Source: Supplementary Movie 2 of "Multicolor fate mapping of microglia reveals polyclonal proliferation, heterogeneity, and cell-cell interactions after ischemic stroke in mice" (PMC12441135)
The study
The authors use Microfetti mice (Cx3cr1 creER/+ R26R Confetti/+), in which tamoxifen makes microglia randomly and heritably express one of four fluorescent proteins. Six weeks after tamoxifen, female mice undergo 30-min middle cerebral artery occlusion and reperfusion; microglia are then followed by imaging and electrophysiology.

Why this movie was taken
It adds live imaging to observations in fixed tissue. Acute 250 µm coronal slices containing the striatum, cut 8 weeks after stroke, are kept in oxygenated fluid at room temperature and filmed by spinning disk confocal (40x). Green is cytoplasmic YFP and magenta cytoplasmic RFP; each fills a microglial cell, and different colours mark different clones. Stacks were taken every 1 min for 10-15 min. The file opens with a title card and has numbered parts; part 4 is a single z-plane time series, with a clock that reads 00:15 at the end (taken as 15 min) and a 3 µm scale bar. The earlier parts were not checked.

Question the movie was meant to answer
How do neighbouring microglia of different colours behave relative to each other over several minutes?

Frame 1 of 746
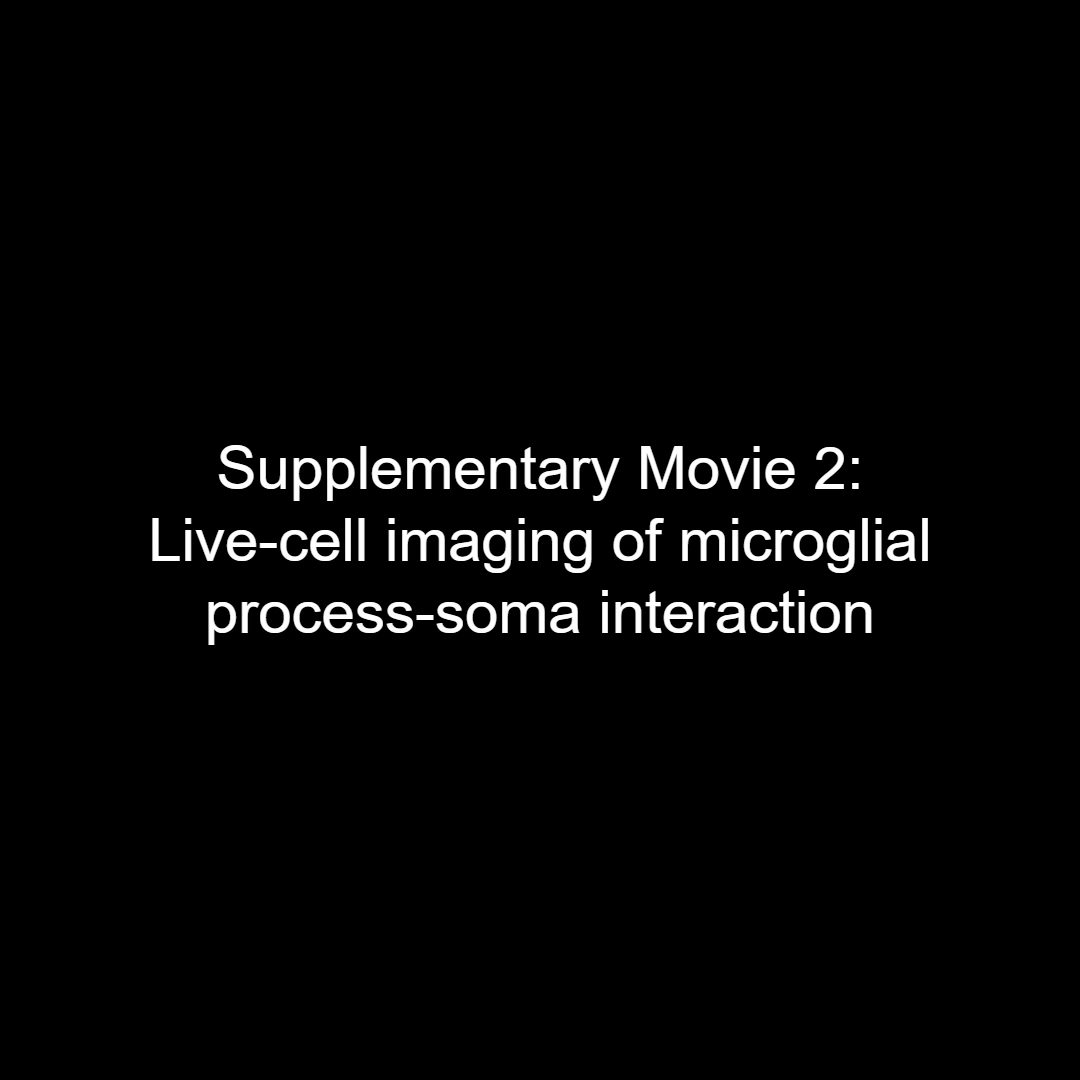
Microglia, the brain's resident macrophages, normally tile the tissue: each soma stays put while actin- and microtubule-based processes extend and retract over minutes, sampling synapses, vessels and neighbouring cells. In healthy brain, neighbours largely keep to separate territories. After a stroke, they proliferate around the injury, so daughters of one founder can crowd together and meet cells of other lineages.

In these mice, recombination before the stroke gave each labelled microglial cell a fluorescent protein that its daughters inherit. Cytoplasmic YFP or RFP fills soma and processes, so a contact between a YFP cell and an RFP cell must join two separate cells of different labelled lineages; a shared label suggests kinship but does not prove it, because only four labels exist. The slice comes from striatum eight weeks after occlusion, long past the acute phase, although slicing is itself a fresh injury that can activate microglia, and room temperature probably slows their processes.

The title card shows no cells yet, so the state of the tissue is unknown. It names the interaction to be probed, one between a process and a soma: whether a process reaches a neighbour's cell body, and whether it lingers, moves over it or withdraws.

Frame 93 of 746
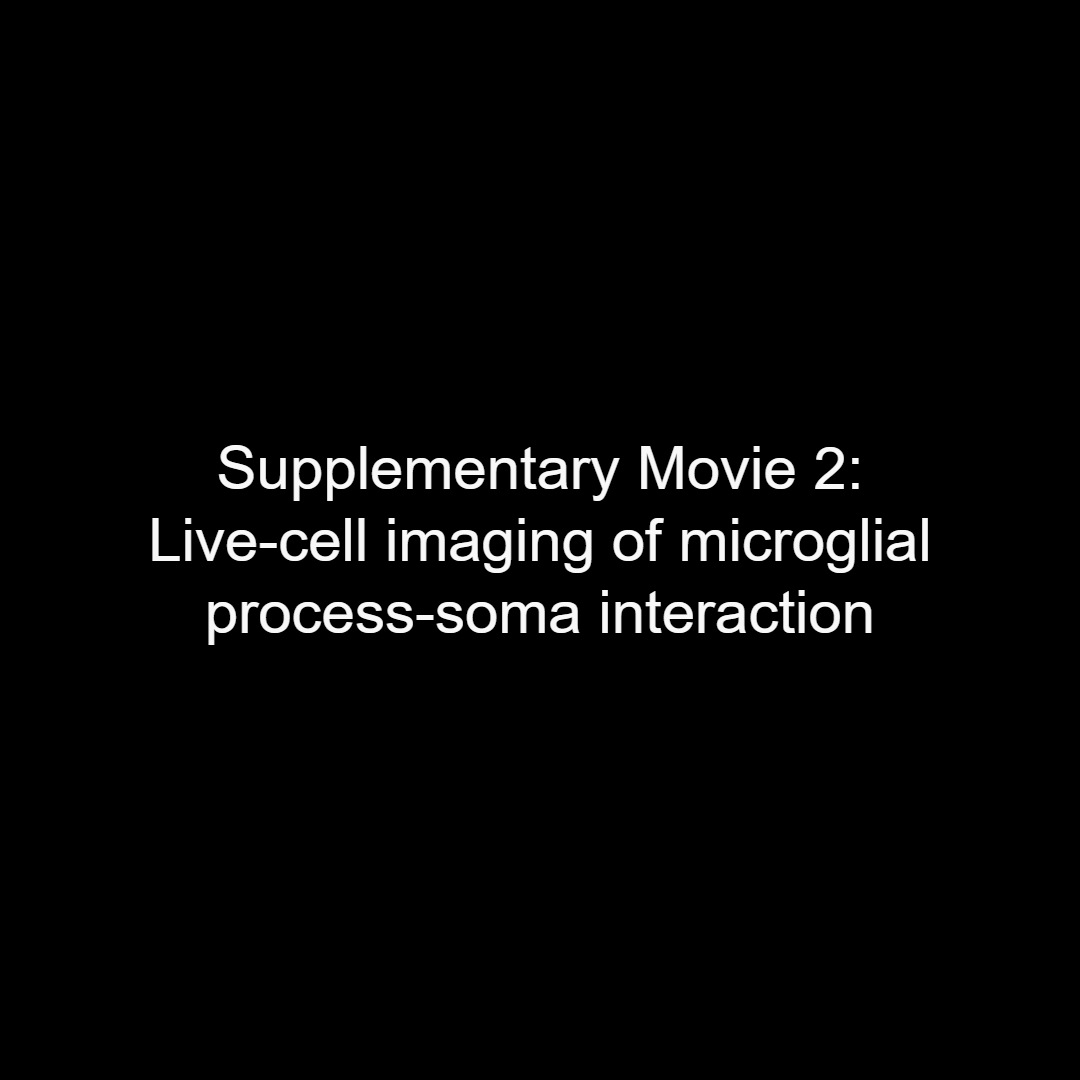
The microglia are still out of view: the title card has not changed, so this interval carries no information about their processes, their somata or any contact between lineages. No experimental time has passed for the tissue either, since the card is not part of the one-stack-per-minute recording, and its stillness must not be read as quiet cells. Whether YFP and RFP microglia in this post-stroke striatum touch at all, and whether such contacts hold or turn over within minutes, remains open until the first image of the slice.

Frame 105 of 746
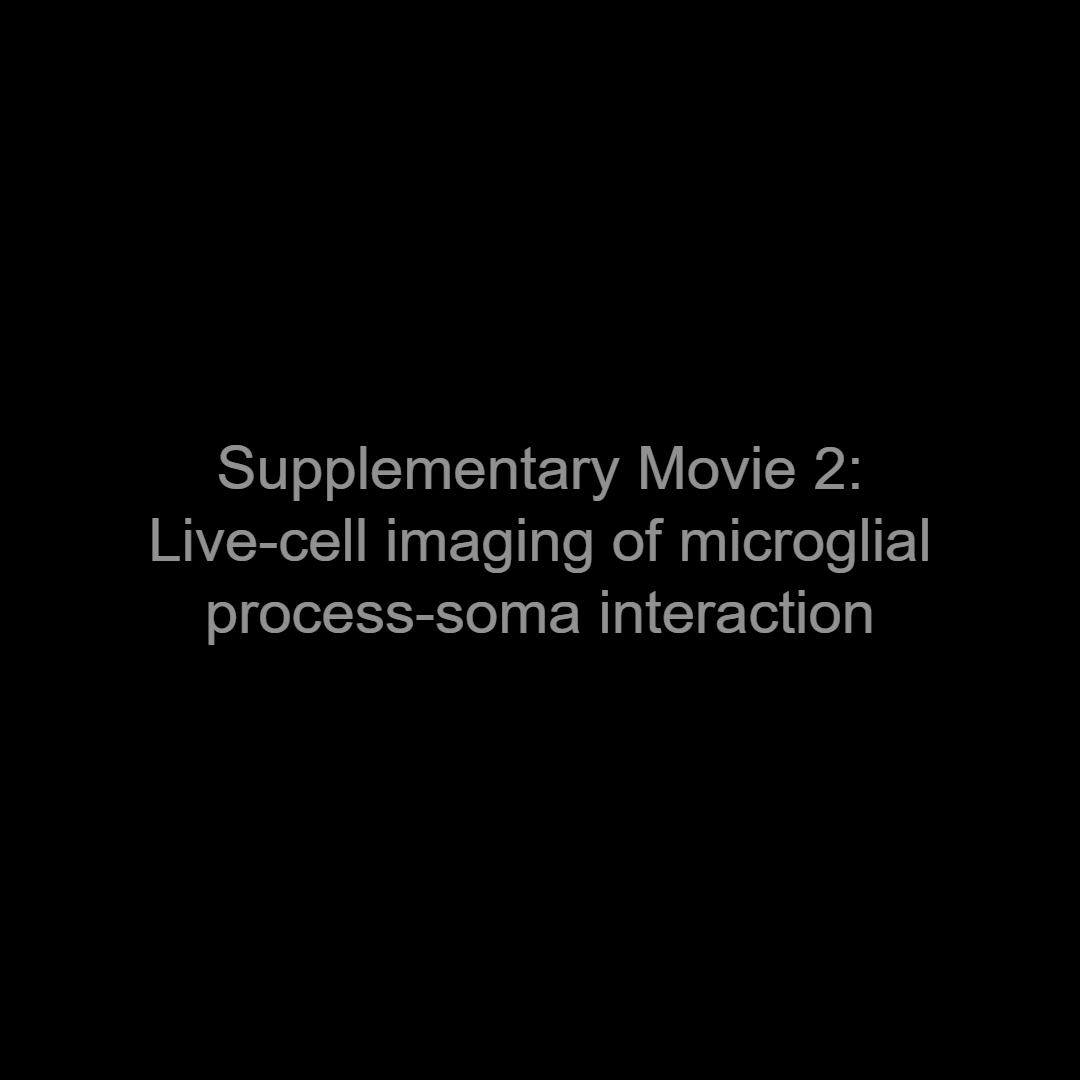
No microglia have come into view yet: only the title text dims, an editing fade, so neither YFP nor RFP cells have shown any behaviour and the fading says nothing about fluorophore loss or cell health. The recording of the slice has still not begun.

When the cells do appear, the test of a real process-soma contact will be whether a process of one label stays apposed to a soma of the other label across successive one-minute stacks, and whether the soma's outline or the process tip changes where they meet. In other work, microglial processes typically move on the order of a micrometre or so per minute in living brain, so one-minute sampling should catch most extension and withdrawal, though not the fastest filopodial probing. Overlap in a projection alone could be one cell lying above another, so single planes will count for more.

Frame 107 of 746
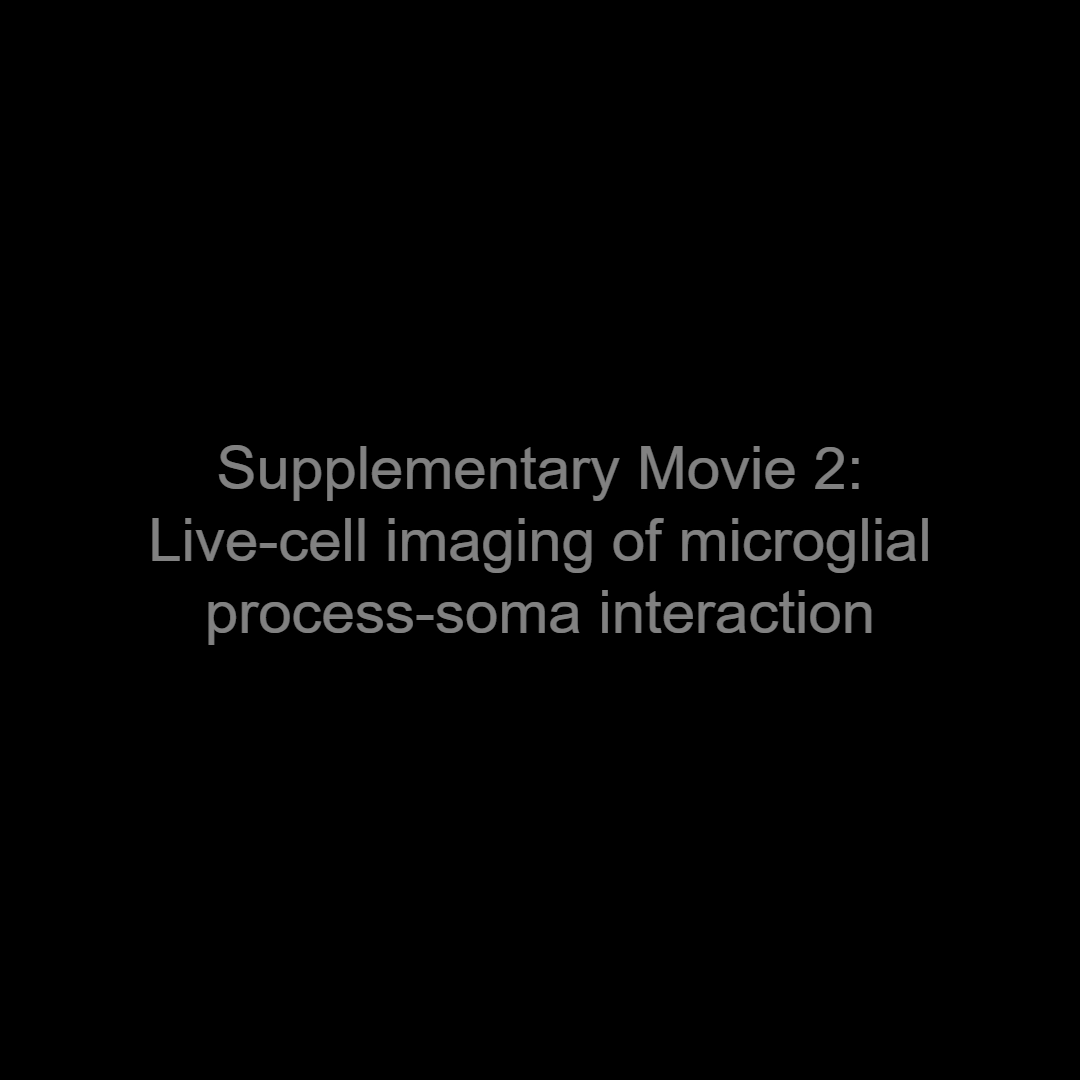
The microglia remain unseen: the title is still fading and no slice tissue has appeared, so this interval adds nothing about how YFP and RFP cells behave toward one another, and no experimental time has passed for them.

One point is worth settling before they appear. A microglial process reaching a neighbour's soma could be doing several different things: brief surveillance, in which the tip touches and withdraws; a lasting junction-like apposition; or the start of engulfment, in which the process would widen into a cup around the soma. In other work, microglial processes make specialised contacts with neuronal cell bodies that depend on the purinergic receptor P2Y12; whether contacts between two microglia use similar signalling is a guess here. Cytoplasmic labels can show how long a contact lasts and what shape it takes, but not which receptors hold it.

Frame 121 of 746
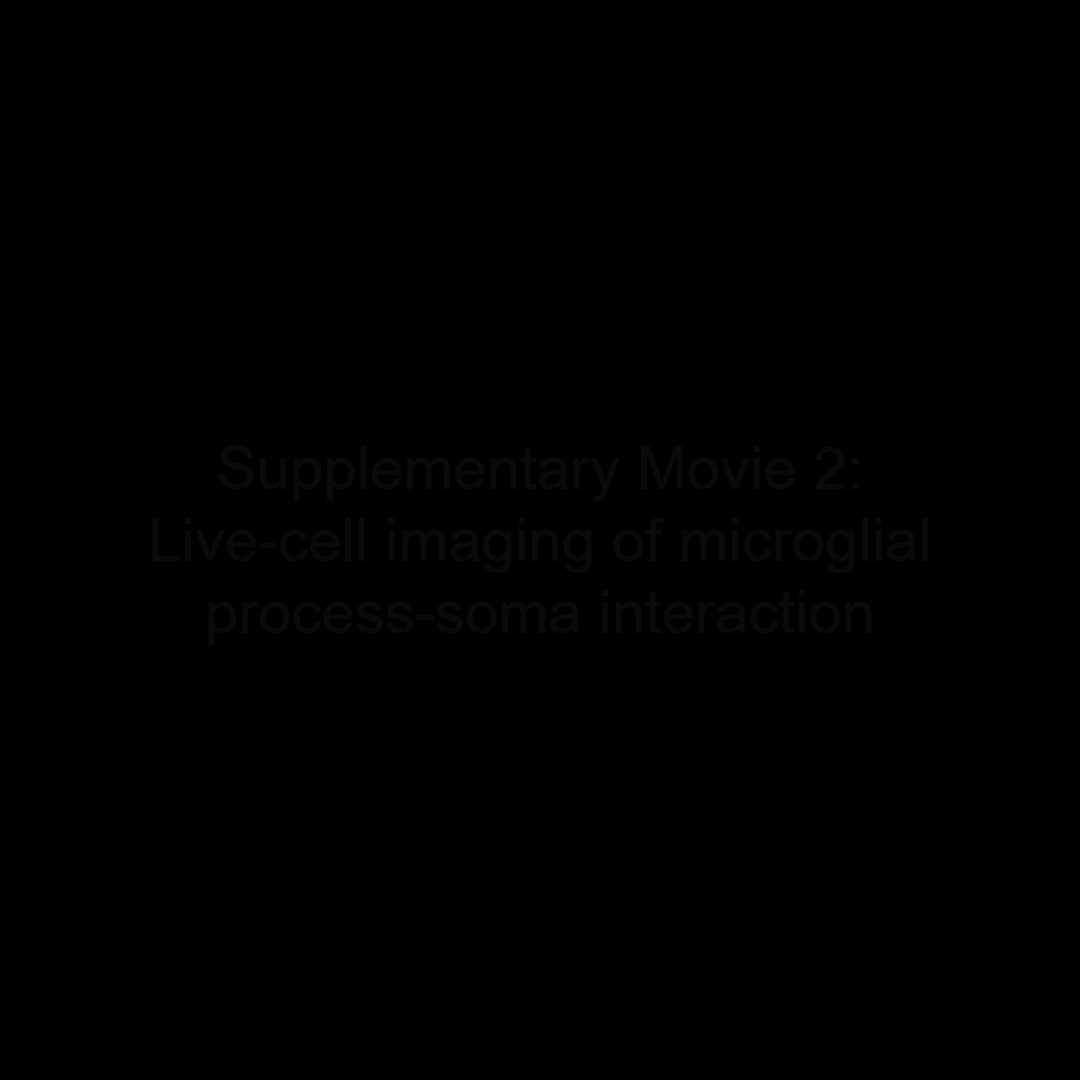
No microglia have appeared yet: the title has faded almost to black with no slice tissue behind it, so the YFP and RFP cells have still shown nothing about how they behave toward one another, and no experimental time has passed for them.

One limit on what the coming images can prove is worth stating. Each label fills the cytoplasm and does not mark the membrane, so where a YFP process meets an RFP soma the two signals can abut without revealing the gap between the membranes, and light microscopy cannot resolve a gap of tens of nanometres. Very thin filopodia hold little cytoplasm and may be too faint to see, so a process that seems to stop short of a soma could still be touching it. Unlabelled cells or processes could also lie between the two.

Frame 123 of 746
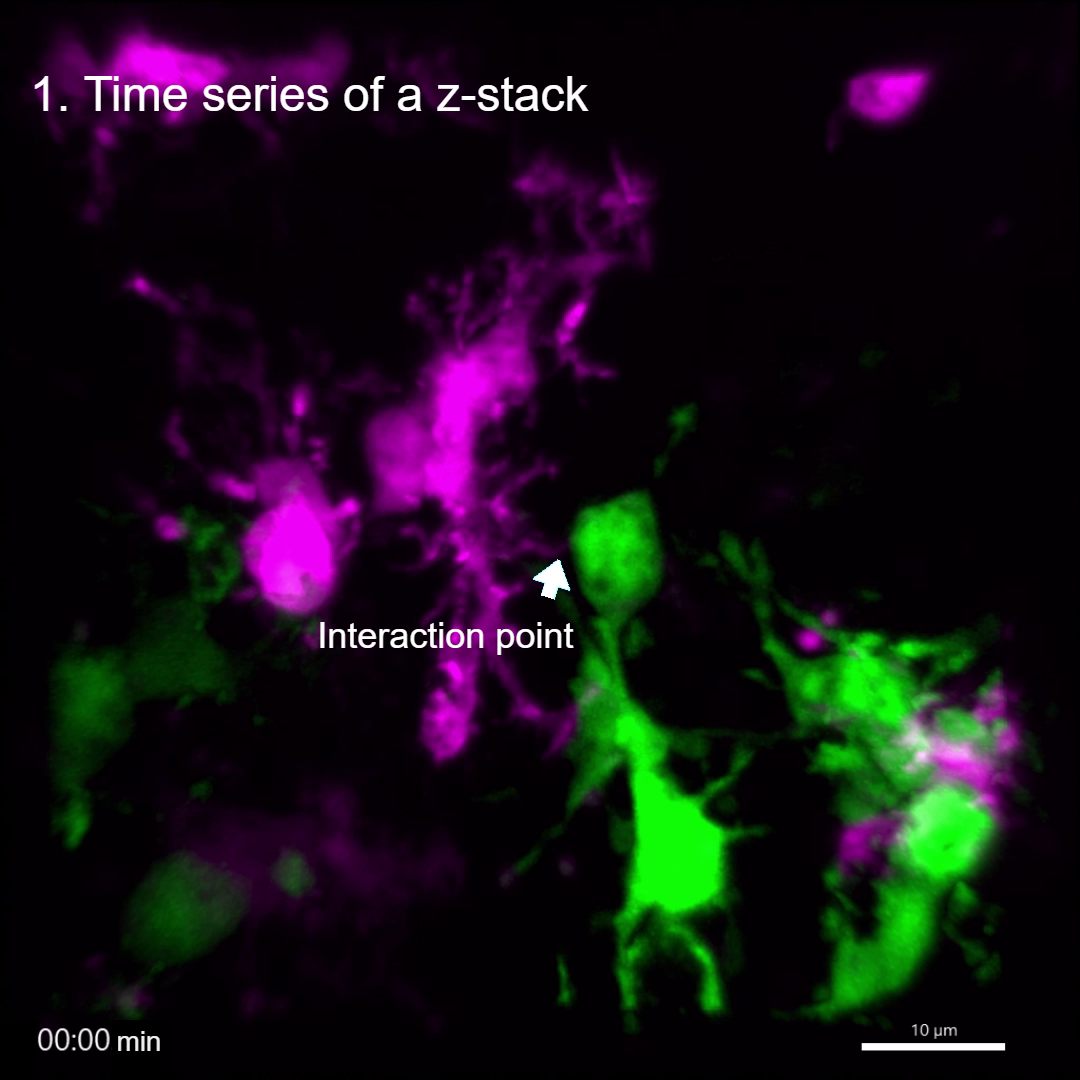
Microglia of two labelled lineages sit crowded together in this post-stroke striatum, as the clock starts at 00:00. YFP and RFP somata lie only about 10-20 µm apart, whereas in healthy brain neighbouring somata are usually several tens of micrometres apart. Same-label cells group together, which fits local proliferation of founders, though the stack may flatten cells at different depths into apparent neighbours.

The central RFP microglia carries many short, fine branches. At the marked interaction point, one faint RFP process ends at or just beside the edge of a rounded YFP soma, with no cup around it, so this looks more like probing or apposition than engulfment. Nearby, RFP material interleaves with a YFP cluster and the labels overlap; that could be intertwined processes, stacked cells or ingested debris.

This single time point gives arrangement, not motion: whether the process was extending or already anchored is unknown.

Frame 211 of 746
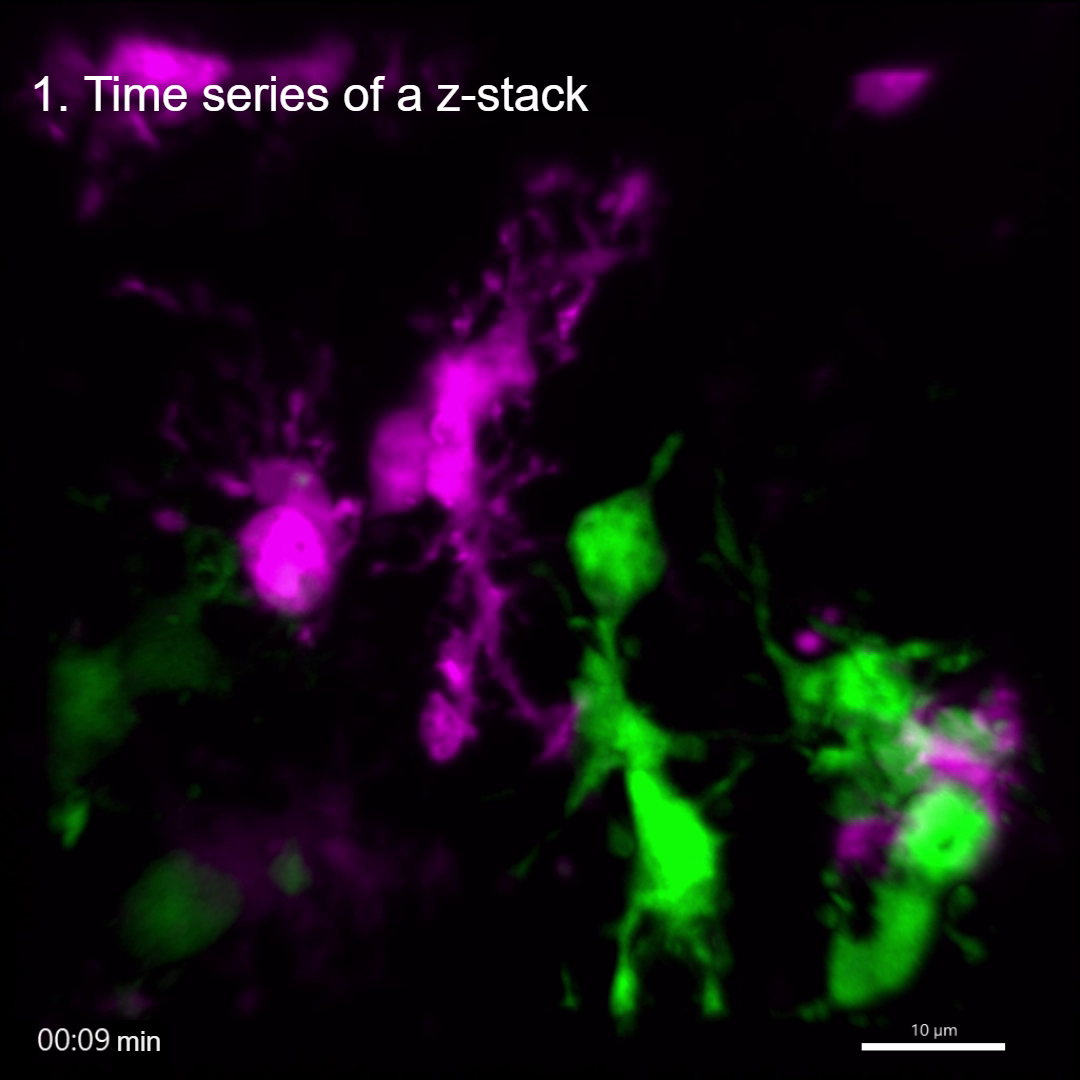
The RFP microglia probes its YFP neighbour's soma and then withdraws. Its fine process stays at or beside the YFP cell edge through 6 min, with its tip fullest at 5 min. It is still within about half a micrometre at 7 min, is clearly shorter at 8 min and leaves a gap of at least 2 µm at 9 min. The YFP soma keeps its place and no cup forms, so this favours transient surveillance over engulfment or a stable junction. The withdrawal probably reflects local actin disassembly, although a tip that thinned below detection would look similar.

Not every meeting is so brief: a thicker RFP branch stays against the YFP process below that soma throughout, and the mixed RFP-YFP cluster also persists.

The sampled YFP cell is remodelling at the same time. Its upper process shortens by nearly 4 µm between 2 and 4 min, while the RFP tip is at the soma, and has regrown almost 2 µm by 9 min. A second, much fainter YFP process about 5 µm long lies beside the soma on the side facing the RFP arbor, and its end overlaps RFP at 8 min, though the stack hides depth. The strongly labelled YFP cell below tapers and its side projections shorten; some dimming of the label may exaggerate this. A fine branch of the YFP cluster lengthens by about 1.7 µm from 5 to 8 min. Neighbours of both lineages thus remodel within minutes while their somata hold position.

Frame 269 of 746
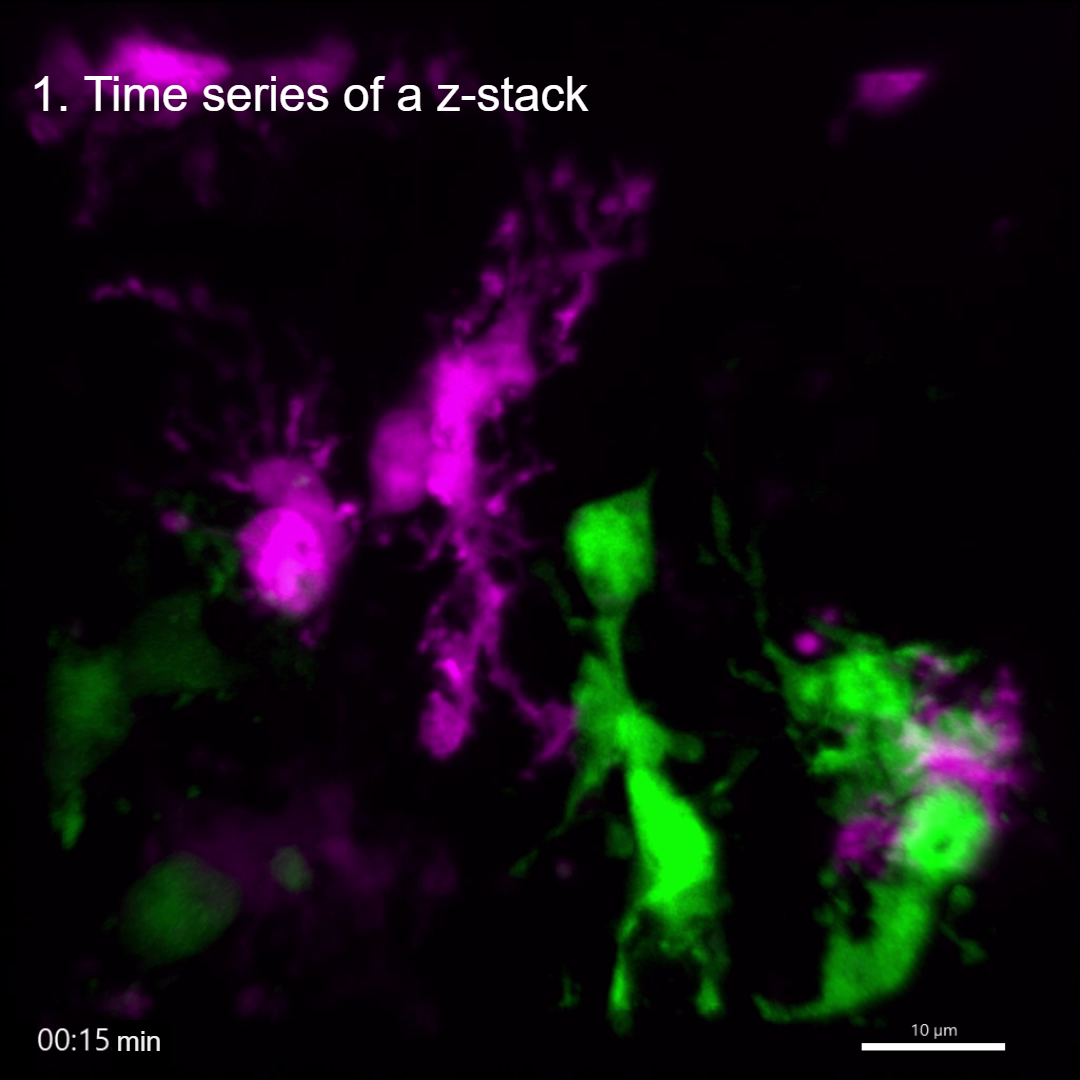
The RFP microglia revisits the YFP soma it had left. RFP lies beside that cell's edge from 11 min, a fine process reaches it around 12-13 min, and by 15 min it is short once more. This looks like repeated brief sampling, although I cannot tell whether the same process returned or another took its place.

The sampled YFP cell is remodelling too. Its upper process stays extended through 12 min, then pulls back about 2.8 µm by 14 min and nearly 4 µm by 15 min, leaving a pointed corner on a soma that stays put and bright. Bleaching is thus unlikely; local actin disassembly and myosin pulling probably drive the retraction. It is the second such withdrawal, after one during the first RFP visit, so this process cycles in and out, and nothing shows that RFP contact triggers it. The fainter YFP process beside the soma persists through the whole interval. Meanwhile, the lower YFP cell beside the mixed cluster thickens and lengthens its tapered tip, thin at 8-9 min, by up to about 3 µm by 15 min.

The thicker RFP branch remains against the YFP process, so lasting apposition and transient probing coexist between these lineages.

